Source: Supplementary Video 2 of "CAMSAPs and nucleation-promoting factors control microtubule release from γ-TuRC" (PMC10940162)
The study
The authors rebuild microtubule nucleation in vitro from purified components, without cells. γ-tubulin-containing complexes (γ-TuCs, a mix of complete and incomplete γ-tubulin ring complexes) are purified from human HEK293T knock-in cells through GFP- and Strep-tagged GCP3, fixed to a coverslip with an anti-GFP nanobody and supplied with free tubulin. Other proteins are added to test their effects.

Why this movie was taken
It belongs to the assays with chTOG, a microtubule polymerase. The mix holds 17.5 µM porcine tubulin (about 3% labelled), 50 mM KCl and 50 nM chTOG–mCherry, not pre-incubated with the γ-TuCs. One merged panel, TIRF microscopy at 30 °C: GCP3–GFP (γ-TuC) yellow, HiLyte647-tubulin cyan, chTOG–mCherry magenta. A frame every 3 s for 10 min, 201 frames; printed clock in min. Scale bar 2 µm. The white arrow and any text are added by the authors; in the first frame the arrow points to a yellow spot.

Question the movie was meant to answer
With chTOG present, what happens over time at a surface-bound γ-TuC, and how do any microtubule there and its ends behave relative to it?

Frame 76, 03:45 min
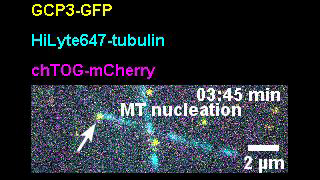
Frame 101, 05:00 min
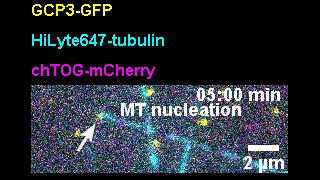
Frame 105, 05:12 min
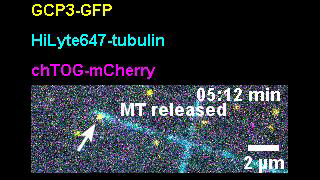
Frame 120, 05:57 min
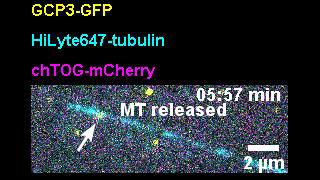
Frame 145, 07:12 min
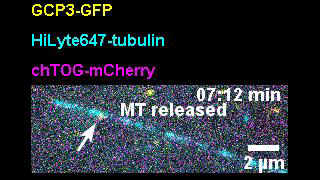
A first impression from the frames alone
A γ-TuC that capped an end for about two minutes loses it without leaving the glass, and the bare end grows past it. Seen: tubulin extends beyond the fixed GCP3–GFP from about 05:09–05:12 and reaches about 3.2 µm by 07:12. No GCP3–GFP travels with the end. Brighter lattice stretches stay still until about 05:36, so the first extension is not sliding. Known: γ-TuRC is usually treated as a long-lived minus-end cap. Inference: the template–lattice interface opened and αβ-tubulin added directly to the exposed minus end. The complex stays behind as a possibly reusable template, but no second microtubule is seen from it before it vanishes at 07:51. This movie cannot show whether chTOG, time, force or an incomplete ring caused the release.

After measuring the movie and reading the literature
Microtubule outgrows the template that nucleated it
In one recorded event, a microtubule held for over two minutes by a glass-bound γ-tubulin complex grew a few micrometres past it from the formerly held end while the complex stayed put; the authors show exactly this event, and count such events, in their own paper.

Two tests a firm mechanism needs, GFP copy number and a release without chTOG, could not be run on this single merged movie. What follows concerns one event.

The question is whether a surface-held γ-tubulin complex really lost the microtubule it had made, or whether the filament slid. Loss is much better supported. The near end of the microtubule sits within about 0.1 µm of the GCP3-GFP spot for 2.2 minutes, then advances from frame 102.5 (95% range 101.5-105.5), reaching 3.1 µm at frame 145 and 3.65 µm before collapsing. The spot moves less than 0.04 µm and no GFP peak travels with the tip.

Speckles act as fixed marks. They barely move until about frame 110, when the end has already advanced about 0.6 µm, and then slip by at most 0.47 µm. Most of the extension is therefore new polymer. Its speed, 0.4-2.6 µm/min, is below the plus end's 7.8 µm/min, as expected for a minus end. The original stretch does not brighten, which argues against an overlapping filament. Two measurements fit less neatly: the new stretch is about 1.5 times brighter than the old, and it disappears in a single 3-s step. A second filament abutting the complex would also give these, so I keep release at 88%. That the molecular interface opened is inference; cause and template reuse are untested.

It is not new. The movie's legend is 'Microtubule release from γ-TuC in the presence of chTOG', and Extended Data Fig. 3a,b shows this event and its kymograph. The text gives release rising from about 1% to 2.5-3% with chTOG, but at the 50 nM used here the plotted mean, about 0.9% (n=280), is no higher than the control's 1.2% (n=52). The event cannot be credited to chTOG. With recombinant human γ-TuRC and no chTOG, about 88% of nucleated microtubules stayed attached (n=76); two other studies saw no release without added factors. Of three further movies, one shows outgrowth, with CAMSAP3; two do not.

One detail was not met in print. Around release a crossing microtubule collapsed and the filament bowed by about 0.1 µm. The bowing began before that collapse, and a second crossing filament was also present, so I give a mechanical trigger 8%. One search found nothing directly on it.

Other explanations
1. Sliding alone: speckles nearly still to frame 110 and at most 0.47 µm of shift against 3.65 µm of extension. About 1%.
2. Second filament. Overlap on the old stretch is contradicted by unchanged brightness; an end-to-end filament starting at the γ-TuC is not excluded, and the brighter stretch and one-step loss fit it. Slow speed (0.4-2.6 against 7.8 µm/min) argues against its being a plus end under chTOG. About 7%.
3. γ-TuC touching the side and never a cap: the microtubule appears at the spot and its edge holds for 2.2 min. About 3%.
4. Within release, cause by a partial ring with uncapped protofilaments pushing off: compatible with the authors' CAMSAP model. Spot GFP is similar to its neighbours, but saturation and bleaching prevent copy counting. Untested.
5. Within release, chTOG as cause: not supported by 50 nM frequencies, no chTOG peak on the growing tip. Untested here.
6. Within release, mechanical trigger: see novel_case.

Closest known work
PMC10940162 (source, opened): the same event, shown, plotted and counted.
PMC9930161 (nearest other paper, opened): human recombinant γ-TuRC on glass without chTOG. About 88% of nucleated microtubules stayed attached (n=76); Methods score dissociation as release or minus-end growth after nucleation. Caps that land on dynamic minus ends leave after about 1 min and dynamics resume. Same kind of event; differs by no polymerase.
PMC7280788 (opened): no detachment in 20 min; chTOG there tested for nucleation. Differs: release not seen.
PMC10450741 (opened): none released without KIF2A, about 2% with KIF2A, almost 40% with KIF2A plus spastin; released ends depolymerise rather than grow.
PMC11099078 (abstract only): partly closed γ-TuRC with misaligned microtubule, a possible structural reason.
Left as new in the assigned finding: nothing. Only the bowing coincidence was not met in print.

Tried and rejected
Sliding as main cause (speckle correlation). GFP or chTOG riding the tip (aligned average). Overlapping second filament, though an abutting one remains. Movement of the complex or stage drift. Duplicated frames. Idea that the later collapse stopped at the old γ-TuC junction: it stopped 0.7-0.9 µm beyond the spot when speckle shift was only about 0-0.2 µm. GFP counting for full versus partial ring: not possible in a saturated merge. GFP loss at frame 158: bleaching or leaving the glass, cannot tell. First bowing measurement may have included label pixels; repeated with tighter offsets.

